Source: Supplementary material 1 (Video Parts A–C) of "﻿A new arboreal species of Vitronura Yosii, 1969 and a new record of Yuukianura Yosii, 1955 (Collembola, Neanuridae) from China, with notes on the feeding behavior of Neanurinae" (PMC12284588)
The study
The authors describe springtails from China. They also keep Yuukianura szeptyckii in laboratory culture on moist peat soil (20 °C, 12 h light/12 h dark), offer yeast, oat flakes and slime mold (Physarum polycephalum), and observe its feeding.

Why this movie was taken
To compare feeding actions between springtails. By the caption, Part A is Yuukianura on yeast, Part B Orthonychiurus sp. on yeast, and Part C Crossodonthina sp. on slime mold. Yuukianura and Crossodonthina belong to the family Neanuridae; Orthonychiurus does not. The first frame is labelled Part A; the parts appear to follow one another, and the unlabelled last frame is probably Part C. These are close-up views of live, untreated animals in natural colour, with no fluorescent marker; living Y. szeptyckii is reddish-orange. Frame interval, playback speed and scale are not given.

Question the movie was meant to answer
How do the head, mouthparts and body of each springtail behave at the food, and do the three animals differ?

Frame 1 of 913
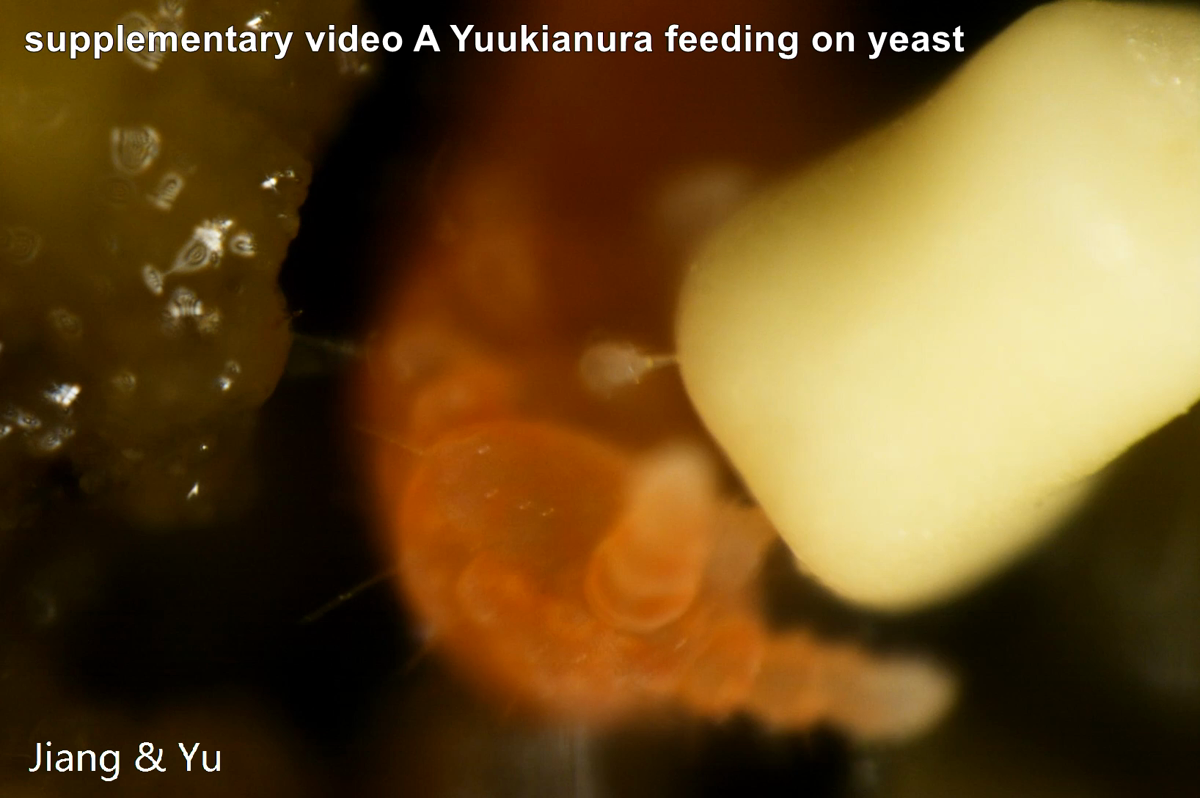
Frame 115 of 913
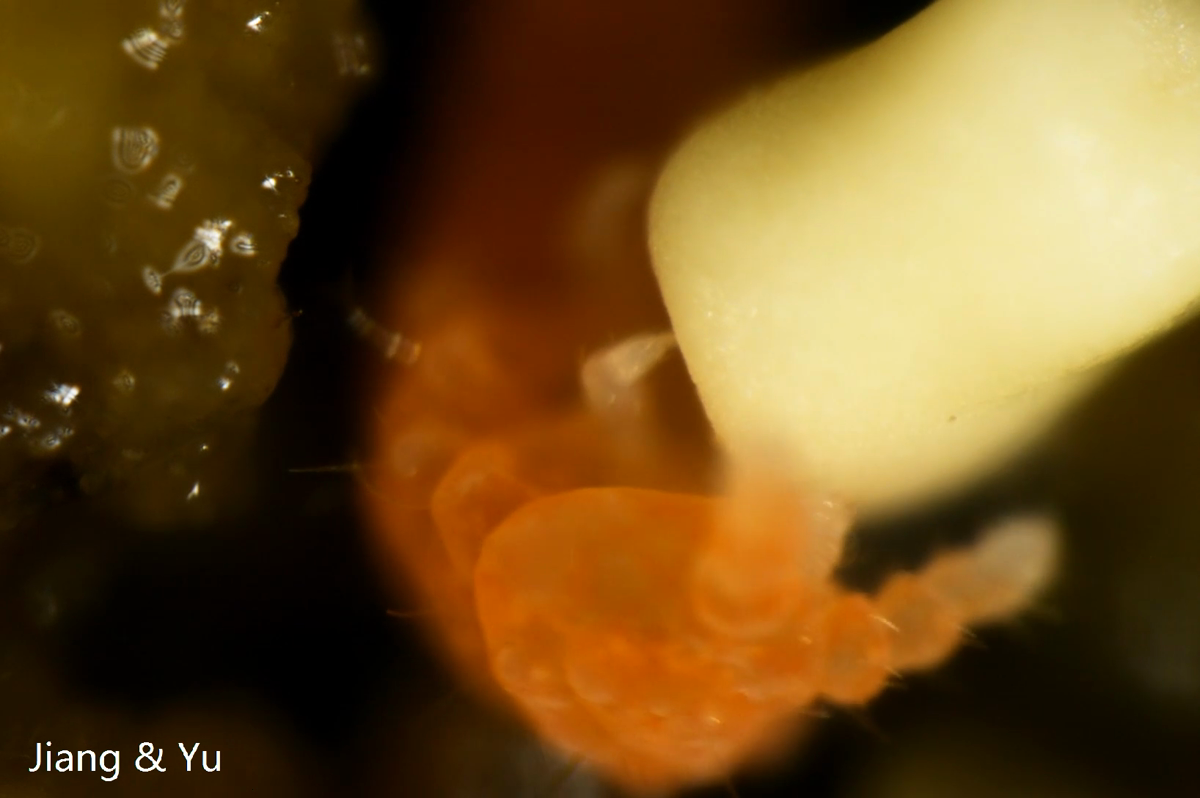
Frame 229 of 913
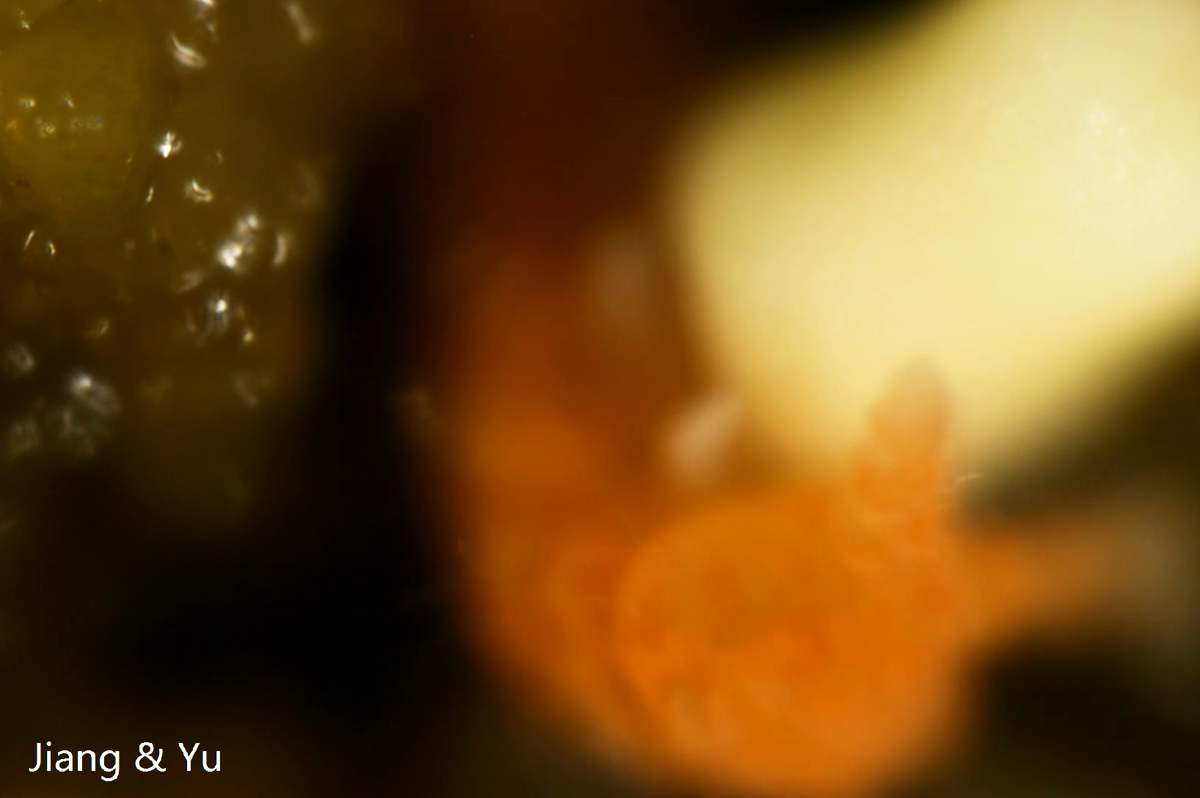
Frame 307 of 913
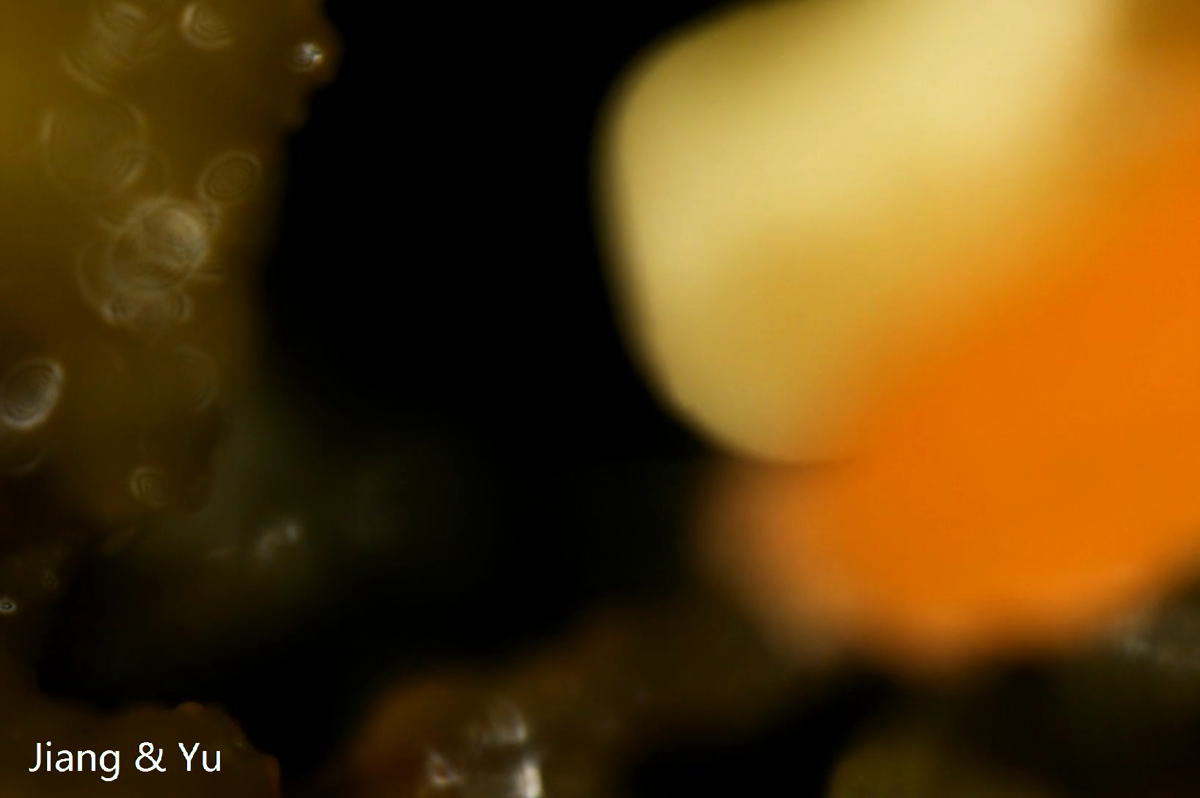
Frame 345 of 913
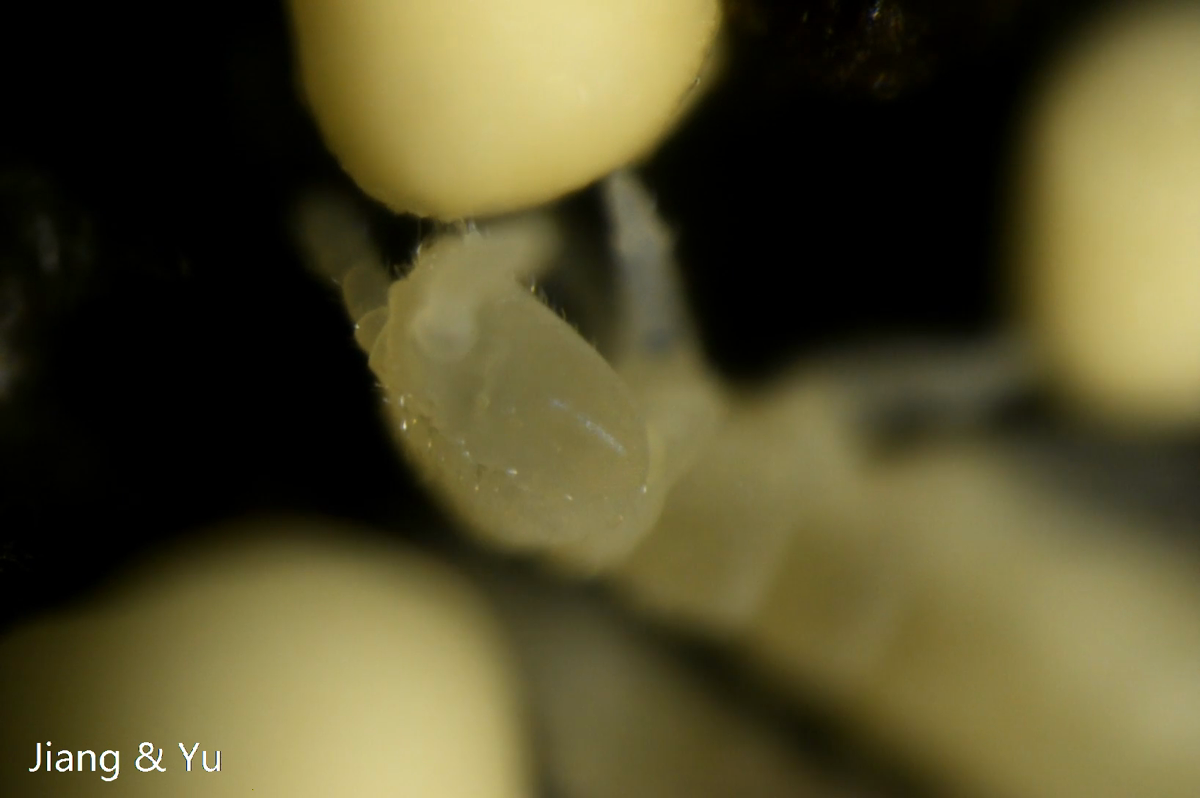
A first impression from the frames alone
Springtails from two families share a slow-draw, fast-return head stroke on yeast. Seen: Yuukianura draws its head back over about 80 frames (117-197) and thrusts it forward in about 14 (197-211). Orthonychiurus backs away over tens of frames and returns mostly within two to six frames (e.g. 413-415, 473-475, 511-515, 571-577). Established: neanurids lack the mandibular molar plate, whereas onychiurids usually keep one. Inference: the visible stroke may be set by firm food and a shared neck-trunk motor pattern more than by mouthpart type, with the slow half as the loaded phase. This was unexpected if sucking and chewing designs imply different head actions.

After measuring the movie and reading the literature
White springtail feeds in slow drags, quick resets
In one film of one white soil springtail eating yeast, the mouthparts stay at the food and move slowly along it for tens of video frames, then lift off and the head swings forward within a few frames; one orange springtail of another family shows a looser slow-back, fast-forward motion.

Some tests this claim needs cannot be run here: there is one animal per species, no frame rate, no side view, no force or food-removal measure, and food and species are confounded. So nothing below extends past the three animals filmed.

In the one Orthonychiurus, the slow-draw, fast-return motion is plain. Its head follows a sawtooth, with draws of 18-52 frames near 1 px/frame and, at 7 of 7 resets, a forward step of 15-31 px between kept frames. The asymmetry exceeds all 5000 surrogates. Against it, mean return speed beats the draws in only 5 of 6 measured returns, the sixth containing a pause. The background is still and there are no internal cuts, so editing or camera motion is unlikely. The Crossodonthina head makes no step above 1 px relative to its background.

The mouth gives the motion a meaning. A dark gap opens between mouth and yeast at 6 of 7 resets, two of them shallow by brightness, and at no other time. Between resets the mouth's place at the yeast moves with the head: in 7 of 7 draws by the head-yeast bridge, in 5 of 7 by a separate tip tracker that failed in the other two. A cruder tracker agreed in none and was judged to be mislocked. The simplest reading is grazing along a strip, then a reset. That food is taken in the slide is untested, as is the 'loaded phase': the mouth slides and the grain moves under 5 px, though the head does step away from the food just before some resets.

In the one Yuukianura, 3 of 3 draws are slower than the following advance, but strokes are irregular, the grain shifts and tracks poorly, no lift-off is visible in the frames examined, and the stroke the first reader featured leads into the animal leaving. The same cycle in both species, a shared motor pattern, and control by food firmness are therefore not established.

The authors already write that Yuukianura's feeding action resembles that of Orthonychiurus, that its head keeps moving, that Crossodonthina stays still, and that form and function may not match. The feeding figures are stills. Left as new is the stroke structure in Orthonychiurus. Hoskins 2015 gives the mouthpart contrast without head kinematics in the passages read. Eight searches found no springtail stroke kinematics; older literature was out of reach.

Side-on film at known frame rate, several animals, both species on both foods, would settle it.

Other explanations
1. Editing, jump cuts or uneven playback. For: frame rate unknown; camera/focus shifts occur in Part C. Against: still background, off-food intermediate frames at 6 of 7 resets, no duplicates or internal cuts. About 5%; uneven playback cannot be fully excluded.
2. Elastic loading: mouth gripped, tension stored, recoil on release. For: the head steps away from the yeast by 3-7 px per 2 frames just before some resets (443, 513). Against: the mouth slides, grain nearly still. No force measured. About 15%.
3. Search for a feeding spot, the authors' reading for Yuukianura. For: irregular Part A strokes, final departure. Against in Part B: repeated sawtooth with the mouth kept at the food. About 50% for Yuukianura, 15% for Orthonychiurus.
4. Food firmness, not mouthpart type, sets the stroke (first reader). Untested: the only still animal differs in both food and species, one animal each.
5. Shared neck-trunk motor pattern across families. Untested; two animals cannot show it. About 10-15%.

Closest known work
Nearest opened: PMC12284588 (source; opened by passages): the same resemblance in words. Left as new: stroke timing, lift-off at 6 of 7 resets, and sliding of the mouth along the yeast in one Orthonychiurus.
PMC4495557 (Hoskins 2015; opened by passages): neanurids are suctorial and lack the molar plate, other Collembola keep it and can be reared on yeast. Same mouthpart contrast; the passages read give no head kinematics. It lists a Supplementary Video 1, which I could not open.
Hits only, not opened: PMC12392097 (head kinematics in substrate-biting fishes), PMC10231059 and PMC3606246 (mouthpart morphology in flies and scorpionflies). Different animals.
Eight searches of open titles and abstracts showed no springtail head-stroke kinematics. Older springtail feeding literature was not reachable.

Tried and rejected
- Jump cuts or duplicates inside Parts A and B: none.
- Camera movement in Part B: background still. The first 'yeast' box overlapped the mouthparts; a clean box did not follow the head in the same way.
- Grain pulled and released by the mouth in Part B: event-averaged shift under 0.5 px; detrended correlations 0.52 and -0.42, mixed and not a clear load signal.
- Regular bite flicker in draws: no consistent period.
- Brightness-only tip tracker: r -0.85 to 0.04, 0 of 7, went against sliding; judged a tracking failure and replaced by a colour tracker, 5 of 7.
- Grain coupled to head in Part A: r = 0.72 in 21-115, -0.07 in 115-195, shift-null fraction 0.056; not accepted.
- My first view that Part A was symmetric: rejected.

